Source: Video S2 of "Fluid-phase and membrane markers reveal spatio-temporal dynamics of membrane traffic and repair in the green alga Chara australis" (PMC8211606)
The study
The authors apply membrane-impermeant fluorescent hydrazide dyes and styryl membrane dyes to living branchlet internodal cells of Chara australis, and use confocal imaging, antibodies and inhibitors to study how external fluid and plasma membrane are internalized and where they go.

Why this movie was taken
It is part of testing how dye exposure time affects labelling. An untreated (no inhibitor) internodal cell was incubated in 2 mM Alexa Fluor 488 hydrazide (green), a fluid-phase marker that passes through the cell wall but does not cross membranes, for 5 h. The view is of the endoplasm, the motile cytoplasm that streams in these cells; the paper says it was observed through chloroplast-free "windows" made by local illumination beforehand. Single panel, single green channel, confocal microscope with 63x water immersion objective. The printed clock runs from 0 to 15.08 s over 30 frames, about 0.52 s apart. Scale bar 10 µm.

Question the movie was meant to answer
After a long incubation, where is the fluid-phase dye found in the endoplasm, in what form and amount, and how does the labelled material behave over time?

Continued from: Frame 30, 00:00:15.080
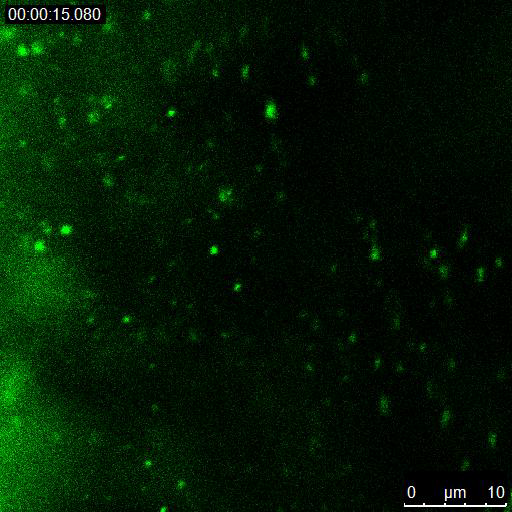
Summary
The *Chara* internodal cell has most simply enclosed external fluid in many small organelles, and its streaming endoplasm carries them along. In characean cells generally, myosin on organelles pulls along actin bundles beneath the stationary chloroplasts. From 0 s the field, roughly 50 µm wide, held dozens of labelled organelles, mostly about 1 µm or less, unequally bright, in mostly dark cytoplasm. Most were exchanged at every half-second step, too fast for uptake or dye loss, but a minority could be followed, all drifting along the edge of the glow: about 2.3 µm/s near it from 0 to 2.08 s, 4 µm/s from 4.68 to 6.76 s, and 7–9 µm/s in mid-field. Organelles farther away were stretched along nearly the same axis, briefly at 1–2 s and more persistently from 8.3 s, most smoothly graded at 11.44 s, probably from faster flow during scanning. Contents were patchy: a group of about ten at 4.16 s, a sparse stretch at 9.36 s and a rich one at 13.52 s. By 15.08 s one organelle beside the glow seemed held back. The glow and its bright patch, probably wall or cortex, stayed fixed.

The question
After 5 h, the fluid-phase dye lies mainly in discrete endoplasmic organelles: dozens per field, mostly up to 1 µm, some 1.5–2 µm, with unequal loads. The common size fits trans-Golgi networks (0.5–1.1 µm) or multivesicular bodies (up to 1 µm) of this alga (PMC4891338), but does not identify them. The first and last frames (0 and 15.08 s) show that this form and abundance persist; the steps between show directed streaming, slow beside the glow and probably faster away from it. No release into the cytosol is visible, though faint uniform cytosolic or vacuolar label cannot be excluded.

The movie answers the question partly. Form and mobility are clear. Organelle identity, uptake route and any fusion are not, and one cell at one exposure cannot show how labelling depends on time. In the study's cytochalasin D movie, after a 10 min pulse, many particles stay near their place between frames, which supports actin-driven transport here, although dye exposure also differs.

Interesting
1. Broad bodies with dim centres and uneven rims recur (6.76, 8.32, 10.40, 15.08 s), often beside a compact body. At 1.5–2 µm they exceed single multivesicular bodies or trans-Golgi networks reported in untreated cells (PMC4891338), so clusters, or small endosomes around an unlabelled organelle, may fit better. I am moderately sure they recur, but unsure what they are. Faster scanning with endosome or trans-Golgi antibodies on fixed cells and a styryl dye would help.

2. Far-side organelles are mostly compact at 0 and 4.68 s, but about half are stretched at 2.08 s, and roughly two fifths from 8.8 s on, against a fifth before 8.3 s. Threefold stretching would need roughly 60 µm/s if one scan fills the half second, within the known streaming range. Making a window is known to retard streaming, which later recovers (PMC12086157), so uneven flow through the window, or drifting focus, could explain this. I am fairly sure of the change but unsure of its cause, because true tubules may contribute. Reversing the scan direction and imaging faster would separate these.

3. One organelle moved at only about 0.6 µm/s near the glow (14.04–15.08 s), sideways rather than along the drift. It may be tethered for exchange with the cortex, or lie in a still pocket. I have low confidence in tethering. Faster, longer imaging with actin and plasma-membrane labels would test it.

